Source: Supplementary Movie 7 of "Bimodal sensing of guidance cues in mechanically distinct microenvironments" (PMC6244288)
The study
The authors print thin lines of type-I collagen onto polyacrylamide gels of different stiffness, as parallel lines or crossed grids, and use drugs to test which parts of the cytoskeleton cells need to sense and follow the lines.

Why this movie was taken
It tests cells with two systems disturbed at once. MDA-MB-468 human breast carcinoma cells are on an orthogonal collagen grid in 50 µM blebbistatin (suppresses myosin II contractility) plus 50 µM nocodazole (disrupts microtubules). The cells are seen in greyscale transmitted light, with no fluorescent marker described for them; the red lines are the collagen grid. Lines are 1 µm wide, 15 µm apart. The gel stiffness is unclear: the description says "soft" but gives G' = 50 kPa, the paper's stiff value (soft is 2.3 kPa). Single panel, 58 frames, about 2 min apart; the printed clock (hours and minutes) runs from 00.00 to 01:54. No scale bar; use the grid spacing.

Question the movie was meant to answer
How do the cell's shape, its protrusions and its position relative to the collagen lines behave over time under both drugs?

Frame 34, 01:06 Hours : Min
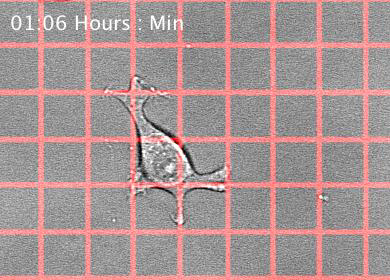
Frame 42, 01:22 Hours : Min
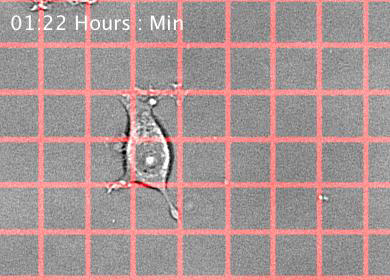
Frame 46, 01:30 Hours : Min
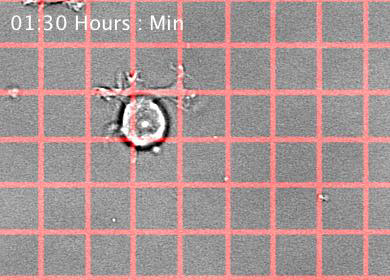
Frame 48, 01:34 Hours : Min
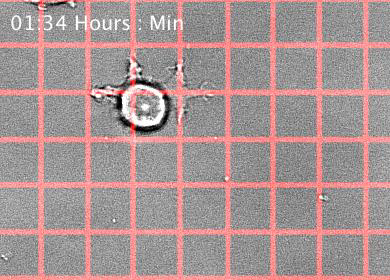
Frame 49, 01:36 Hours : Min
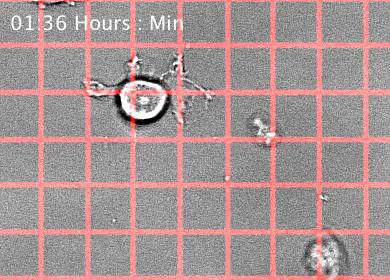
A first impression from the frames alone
A round bead travels steadily inward along the front branch with both myosin II and microtubules targeted. Seen: a bright, sharply round body about 2 µm across sits just below the collagen-held upper branch at 01:18. It lies progressively closer to the cell neck at 01:20, 01:22, 01:24 and 01:26, about 4 µm inward in 8 min (roughly 0.5 µm/min by the grid). The neck does not shift by the same amount or in the same direction. A bright spot at the branch tip at 01:14 may be its source. The notes do not mention it. Known: particles bound to the front of a cell can ride rearward on retrograde actin flow. Inference: this could be a natural tracer of assembly-driven flow or membrane reeling, the kind of front pull suspected at 00:50 and 01:36. It could also be a retracting tip bulb, a large vesicle, or captured debris.

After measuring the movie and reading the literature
Moving bead is probably a collapsing branch tip
In one cell under two cytoskeletal drugs, a small bright ball that slides toward the cell body is most likely the rounded end of a side branch that let go of its collagen line, although a captured speck of debris is not excluded and what pulls the ball is untested.

What would settle this could not be run: there is no membrane or actin label, sampling is every 2 min, and drug action is unchecked. This is one ball in one cell.

Cells on a collagen grid extend thin branches along the lines and constantly give some up. The first reader noticed a bright ball travelling inward beside the upper branch and wondered whether it was a natural tracer of actin flow. The ball is real. It is about 2 µm wide in 5 of 5 frames and moves about 4.5 µm in 8 min, while fixed specks stay within a third of a pixel.

Its history makes it more ordinary. In the two frames before it, a bright ruffled tip sits on the rightward side-branch, and a kymograph lines that tip up with the ball. The tip seems to leave the line, condense and travel into the neck. The path is mostly sideways, and the body swings left at nearly the same rate (0.43 against 0.52 µm/min), so it is not a clean flow speed.

The ball has company. The tail draws in behind a bulb at up to 3.7 µm/min, and a lower-left bead retracts too. By eye, 6 of 9 retracting branches of this cell end in a club, loop or ball. One branch does so in blebbistatin alone (Movie 6) and one in formin inhibitor (Movie 10): 2 of 4 other movies. So the form is not special to the double-drug cell. The DMSO movie shows none where sampled, but is too coarse to call it absent.

Some evidence goes the other way. Three of the nine retractions have no clear ball. Round floating specks of similar look drift past in frames 11, 13 and 26, and one settles nearby around frames 38-41. The ball's thread is only suggested. I therefore put a retraction bulb at about 68% and captured debris at 15%.

The paper does not mention the ball in the passages read. It uses this movie to show dendritic migration without microtubules, and Supplementary Fig. 7 already shows frequent protrusion-retraction cycles in blebbistatin. The nearest paper opened reports membrane tubes contracting despite blebbistatin or nocodazole; rearward bead motion that barely needs myosin II is also known. The pull on this ball is untested, and nocodazole is printed as 0.1 nM, 50 nM and 50 µM in different places (movie description), so a claim about the two drugs would be premature.

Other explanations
1. Captured floating debris (about 15%). For: round floaters with the same look in frames 11, 13, 26, a speck settling around frames 38-41, and the bead first sharp at frame 40. Against: bright material at the right place in frames 38-39, directed inward path, loss into the neck. If true, it would be a bead carried in by the cell.
2. Internal vesicle or particle of the cell's own, riding retrograde flow (about 10%). For: steady inward path. Against: it arises where a branch tip is collapsing; much of its sideways motion is shared with the body. Its 0.4-1.1 µm/min is below the 46.6 nm/s (2.8 µm/min) of beads on 3T3 lamellipodia in PMC5299216; the cells differ, so this is weak evidence.
3. Bleb, detached fragment or migrasome-like swelling (about 6%). A migrasome would be expected to stay behind on its fibre (established knowledge).
4. Stage drift, fixed debris or compression artefact (about 1%): fixed specks hold within 0.33 px SD.

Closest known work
Nearest opened paper: PMC13578904: actin in pulled membrane nanotubes contracts in load-fail cycles despite blebbistatin or nocodazole, tested separately in the passages read; ADF/cofilin proposed. Same: inward pull in a thin process not needing either system. Differs: tweezer-pulled tubes from axons and fibroblasts, no tip bulb on collagen.
PMC5299216 (opened): beads on 3T3 lamellipodia move rearward mainly by actin turnover, only slightly slowed by 50 µM blebbistatin. Differs: added bead, broad lamellipodium.
PMC6244288 (source, opened): reports edge oscillation under blebbistatin, not bulbs.
Not opened, abstract openings only: PMC6863396 (membrane tension and RhoA-ROCK rear retraction), PMC7617726 (migrasomes), PMC10585809 (filopodial tip vesicles, shed).
What is left as new: only a description of one bulb-like body drawn in from a collagen-guided branch with both drugs present.

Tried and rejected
A generic round-blob detector could not count events because it fires on the bright cell rim and interior. First guesses for the fixed specks missed them; corrected in a check. A flow tracer was tested against nucleolus, neck edge and other bulbs and not favoured. Stage drift rejected. Movie 3 is too coarse to serve as a negative control. Movie 6 speeds in frames 32-34 jump between two lobes and are unusable; the fast reeling (12-13 µm/min, frames 40-42) links the knob by eye. An all-branch check of the main movie weakened the claim: 3 of 9 retractions lack a clear ball, and similar round floaters occur. No search found this exact event; searches cover openly licensed titles and abstracts only.

